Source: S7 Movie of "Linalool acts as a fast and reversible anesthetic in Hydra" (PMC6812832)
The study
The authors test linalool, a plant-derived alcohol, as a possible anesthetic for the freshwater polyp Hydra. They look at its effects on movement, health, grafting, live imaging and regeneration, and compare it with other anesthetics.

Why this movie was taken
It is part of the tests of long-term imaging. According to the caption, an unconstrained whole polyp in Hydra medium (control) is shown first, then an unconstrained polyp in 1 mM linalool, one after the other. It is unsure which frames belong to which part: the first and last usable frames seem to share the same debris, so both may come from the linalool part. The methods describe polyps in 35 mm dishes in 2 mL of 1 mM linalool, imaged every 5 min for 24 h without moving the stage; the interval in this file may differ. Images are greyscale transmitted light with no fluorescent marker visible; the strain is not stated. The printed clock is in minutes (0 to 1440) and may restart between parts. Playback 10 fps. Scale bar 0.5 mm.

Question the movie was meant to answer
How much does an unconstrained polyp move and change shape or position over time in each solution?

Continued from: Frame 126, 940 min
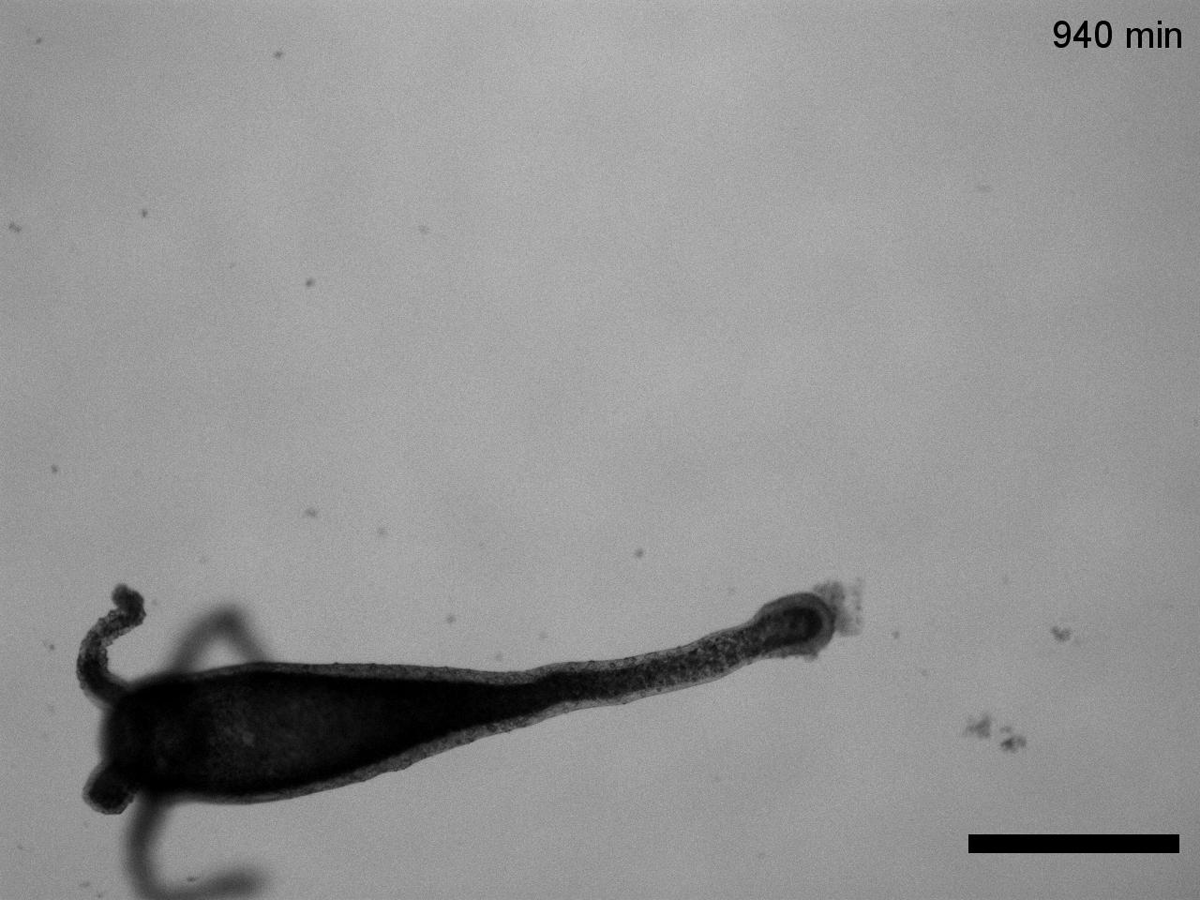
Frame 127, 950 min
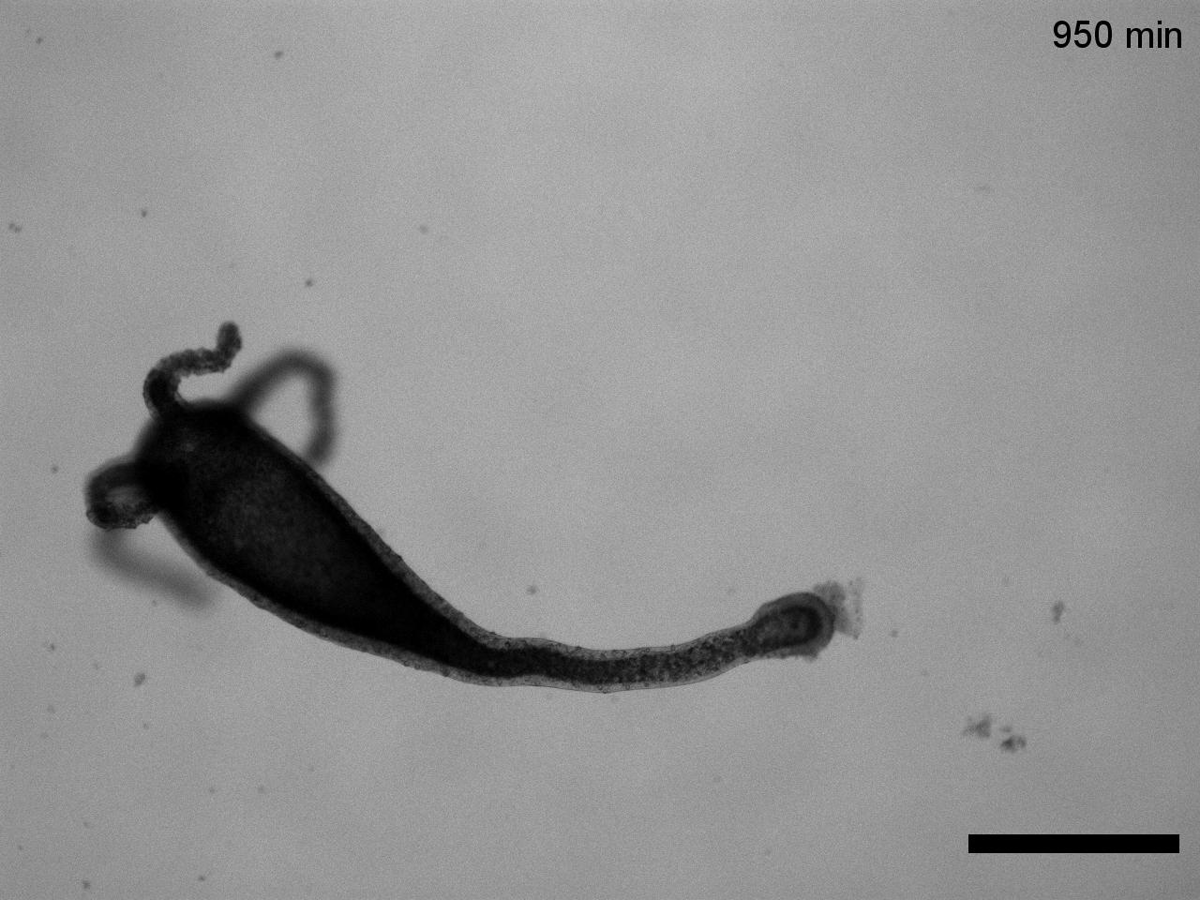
The polyp makes a quick bend without shortening. Its upper body swings about 35 to 40 degrees, carrying the head roughly 0.7 mm within 10 minutes, much faster than the preceding drift, while the basal disc holds fast. The bend is concentrated where the broad upper body narrows into the stalk, with the rest of the stalk curving gently. Ectodermal fibres along the concave side are probably shortening while those opposite lengthen, and the slender stalk flexes more easily than the fluid-filled body above it.

Column length stays near 1.75 mm and the upper body near 0.32 to 0.35 mm wide, so the slow elongation has paused and no emptying or refilling is evident.

The tentacles mostly turn with the head in their previous arrangement; one that looked like a stub now appears as a loop, by curling or by a slight roll. Some loose particles near the body have also shifted, so a current could have helped, or the polyp may have stirred the water itself. Even at this dose of linalool, one-sided bending large enough to spoil a fixed field of view remains possible.

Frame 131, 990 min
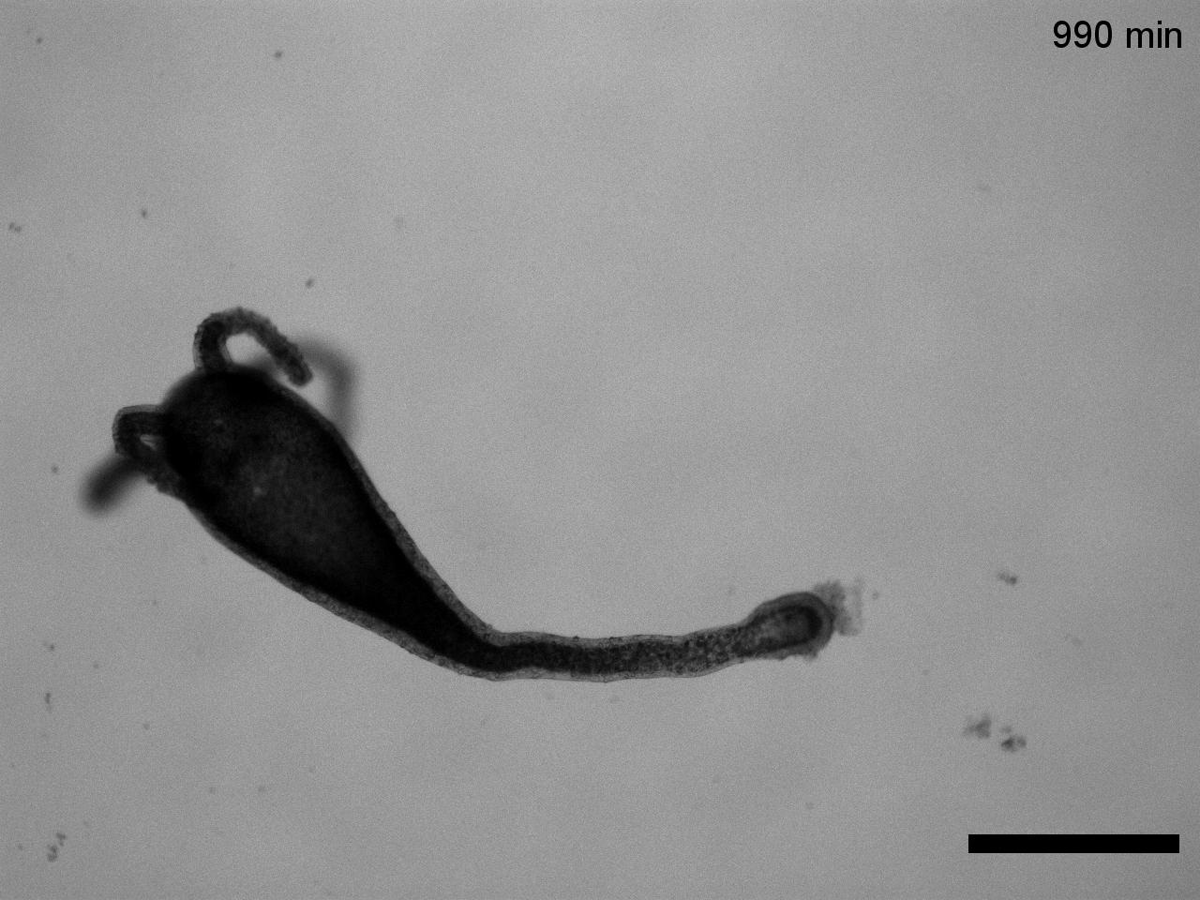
The polyp sways out and back on its fixed basal disc. Its upper body swings about 45 to 50 degrees by 970 min, most of it between 960 and 970, making nearly a right angle with the stalk. By 990 it has almost returned to its starting posture. The joint between body and stalk again does most of the bending, probably as ectodermal fibres shorten first on one side and then on the other. The quick, local reversal makes passive sagging unlikely, though loose particles also shift and a current may contribute.

The upper body widens from about 0.33 to 0.39 mm, mainly after 970, while column length stays near 1.75 mm and the stalk does not thin obviously. The slow elongation has stopped, and ring fibres there are probably yielding to more gut fluid. This hints at renewed osmotic filling, but a slight roll or tilt could exaggerate it.

One tentacle points outward at 970 and hooks back by 980, while its neighbour stays looped, so the tentacles again probably act independently. The polyp in linalool has therefore lost neither bending nor tentacle curling.

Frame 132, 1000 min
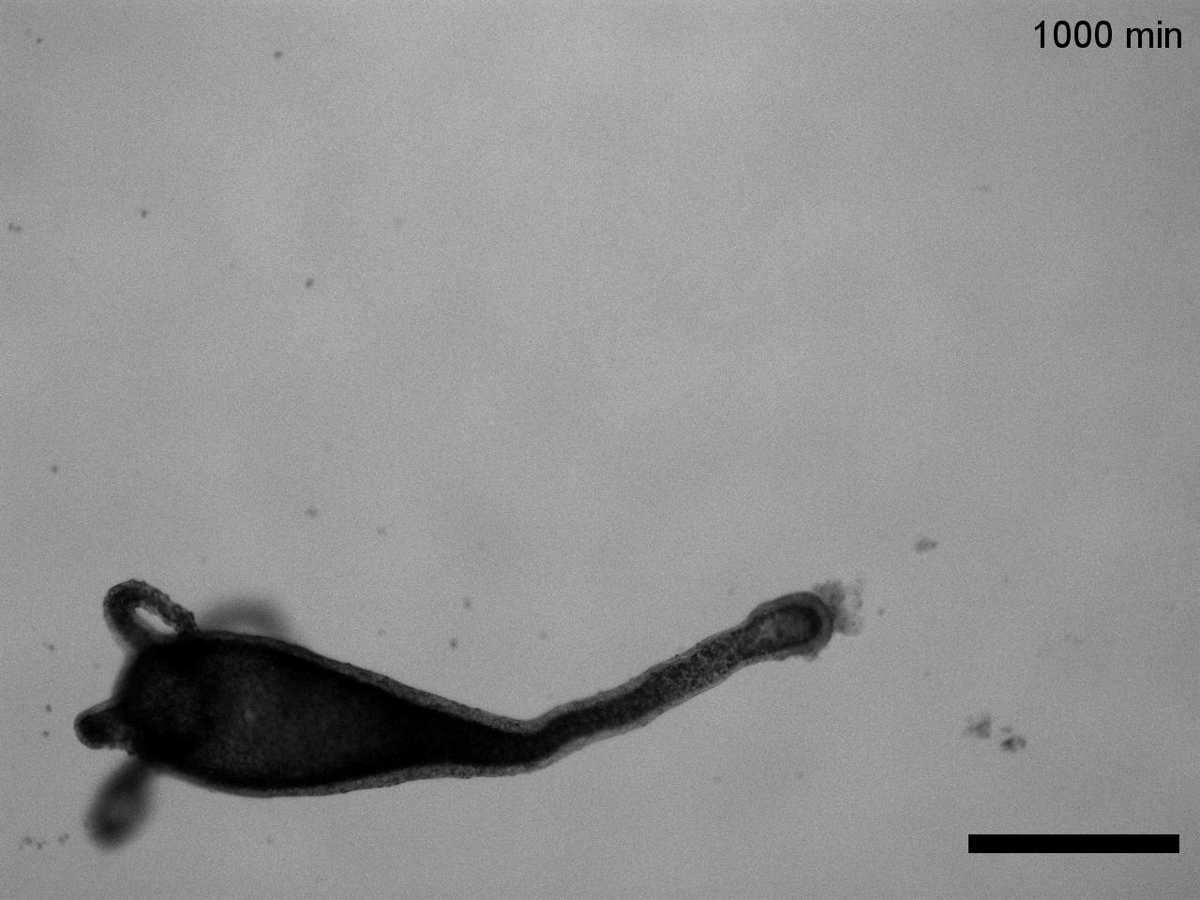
The polyp swings again on its fixed basal disc without shortening. Its upper body turns about 30 degrees and carries the head roughly 0.7 mm, continuing to open the bend between body and stalk. This time the joint accounts for only about half the swing, because the stalk itself pivots by 15 to 20 degrees from near the foot. Ectodermal fibres are probably shifting tension between sides along the whole stalk, relaxing the joint's concave side while curving the stalk nearer the disc. A loose speck of debris beyond the foot drifts about 0.2 mm, but not in the head's direction, so one uniform current is a poor explanation; local eddies remain possible.

Column length stays near 1.75 mm and the upper body changes little in width, so the filling I suggested at 990 min gains no clear support.

One tentacle curls its tip closer to the body wall. Its looped neighbour now looks like a stub, probably foreshortened by a slight roll. Compared with the control, which turned by tens of degrees in most 5-minute steps and often contracted, this large swing is one of few so far in linalool.

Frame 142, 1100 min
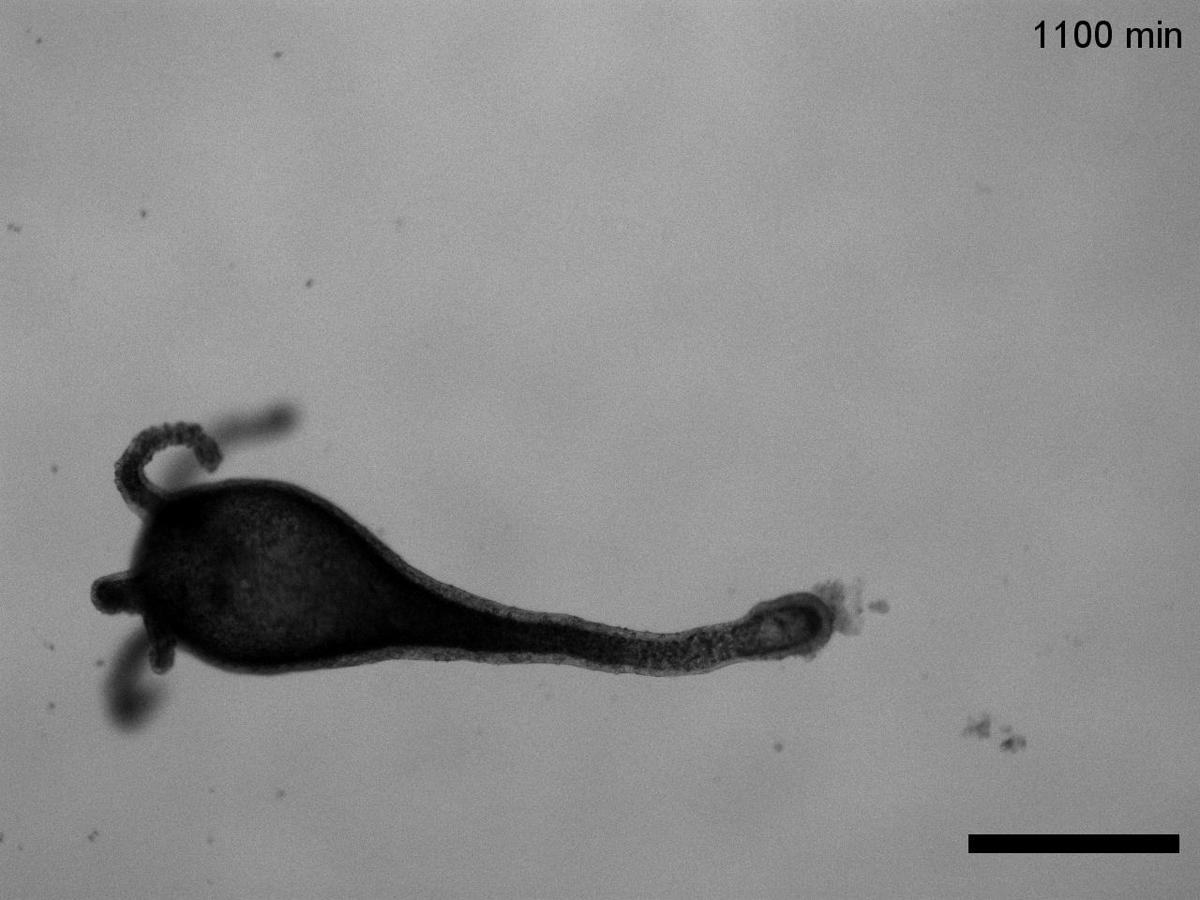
The polyp's upper body is rounding out again while it keeps swaying on its fixed basal disc. The head swings roughly 30 degrees within 20 minutes and leaves view. By 1030 min the joint is almost straight, so body and stalk lie nearly in line. The head then returns over the next 70 minutes and ends slightly past its starting direction, with the curve now close to the foot. Ectodermal fibres are probably shifting tension between sides, first easing the joint and later bending the lower stalk, though a current could assist.

The upper body widens from about 0.38 to 0.43 mm by 1070 and 0.45 mm at 1100, while the column shortens slightly to about 1.65 mm. This revives the refilling idea I discounted at 1000 min. However, the mid-column narrows into a sharper taper, so ring fibres there may also be squeezing gut fluid headward.

One tentacle uncurls by 1080 and hooks back by 1100, showing persistent local tone. Slow refilling without any visible contraction again fits linalool dampening the bursts that normally help wring water out of the body (PMC7452734).

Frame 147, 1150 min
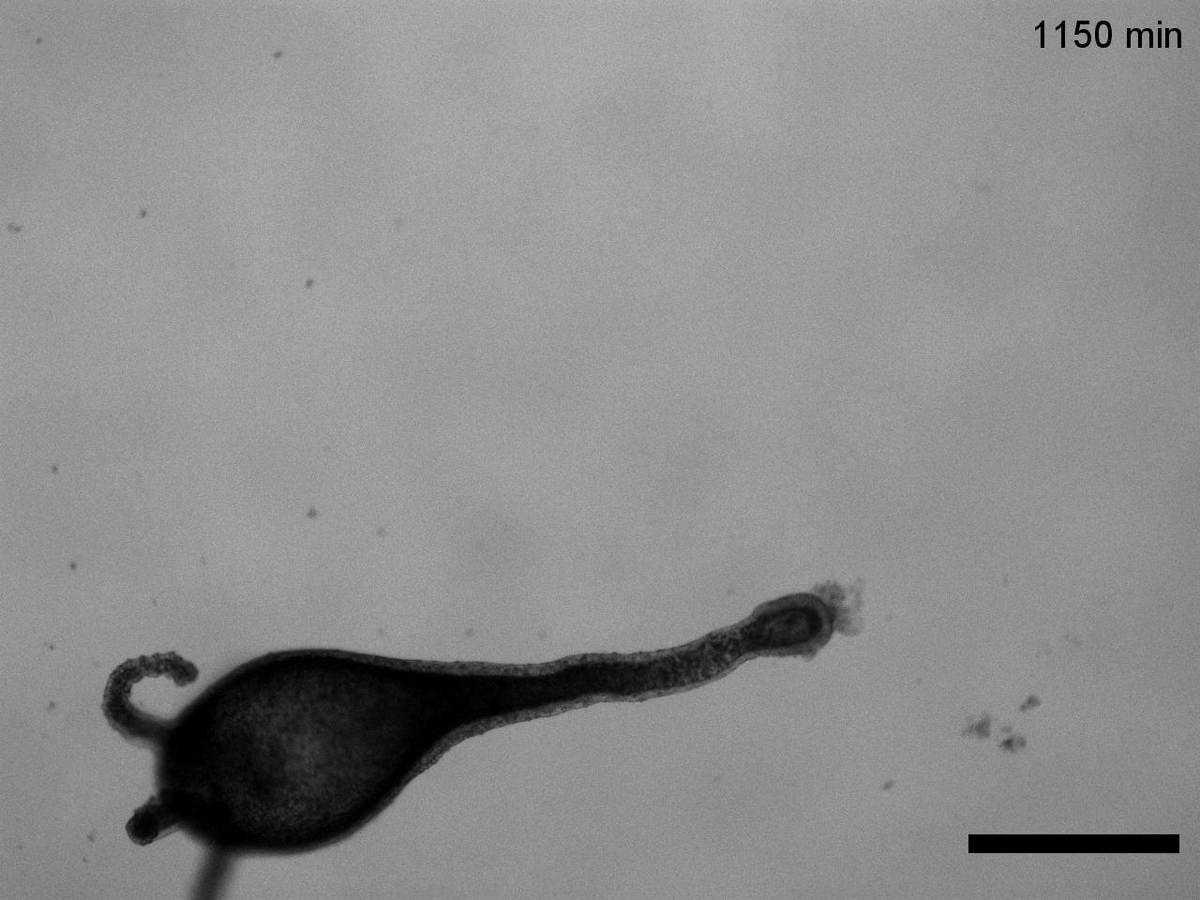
The polyp's upper body stops filling, but the polyp keeps swaying on its fixed basal disc. The head drifts slightly further in its previous direction until 1110 min, then reverses and swings about 20 degrees the other way by 1150, spread over 40 minutes rather than in one jump. The curve near the foot flattens first, by about 1130, and the bend then reappears where the bulge meets the stalk. Ectodermal fibres are probably releasing tension on one side of the lower stalk and later pulling on the opposite side higher up, though a weak current could push the bulky body.

The upper body stays near 0.45 mm wide and the column near 1.65 mm long, so gut volume is probably steady, with no emptying visible.

The hooked tentacle tightens by 1140 and reopens by 1150, again suggesting local muscle tone. Meanwhile one out-of-focus tentacle disappears behind the body and another reaches outward, so the head may also be rolling. Nineteen hours into linalool, slow bending and tentacle tone persist.

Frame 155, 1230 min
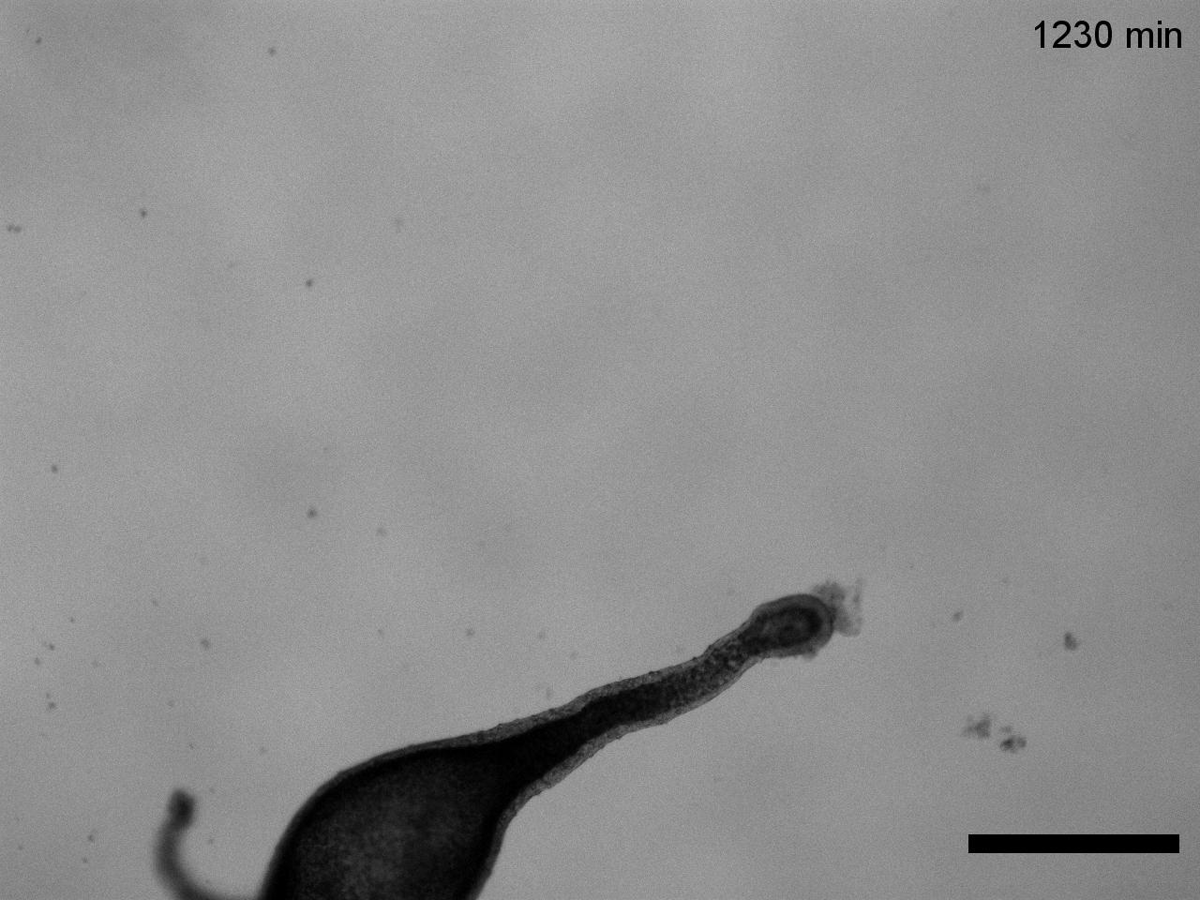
The polyp holds its gut volume and bends in two stages on its fixed basal disc. Until 1200 min it only drifts slightly, while a gentle S-curve forms in the stalk. The upper body then swings about 25 degrees, carrying the head out of view by 1230. The joint below the bulge bends first, by 1220. In the last 10 minutes the lower stalk pivots too, straightening the S-curve. Ectodermal fibres probably tighten along one side at the joint, then shift tension nearer the foot. During that last step one loose particle beyond the foot barely moves and a smaller one seems to shift by little more than 0.1 mm, which argues against a strong current there, though weak local flow is possible.

The bulge stays near 0.45 mm wide, with no visible emptying or refilling; column length is unchanged at about 1.6 mm until the head leaves view.

The hooked tentacle tightens by 1160, lies near the body wall until 1200, then opens outward, so local tone persists under linalool. Another appears out of focus behind the body from 1180 to 1200, perhaps because the head rolls.

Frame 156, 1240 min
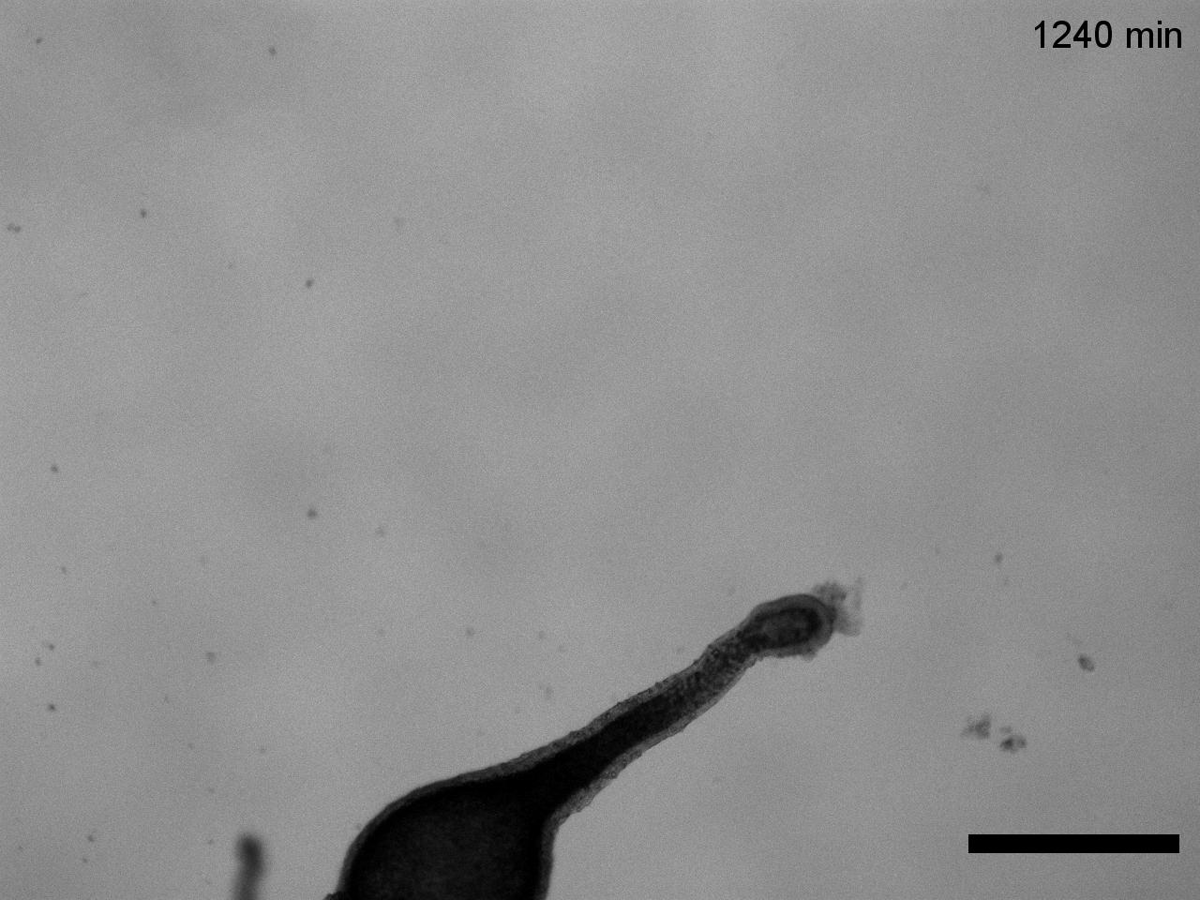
The polyp continues the swing it began before 1230 min, now mainly by turning its stalk about the fixed basal disc. The stalk pivots roughly another 10 degrees in the same direction within 10 minutes, and the bend becomes sharper just above the disc. This supports the earlier idea that bending tension had moved footward: ectodermal fibres are probably shortening along the concave side of the lower stalk, which carries the fluid-filled body with it. The adhesive at the disc still bears this load without slipping.

The particle beyond the foot, nearly still in the previous step, now shifts slightly, and a smaller one moves almost 0.2 mm in another direction. Local stirring or weak flow could therefore contribute, but one uniform current does not explain the swing.

The visible bulge remains about as wide, and the distance from foot to joint is unchanged, so there is no sign of emptying or longitudinal contraction. The head is hidden, and the tentacle tip largely travels with the body, so independent tentacle activity cannot be judged here.

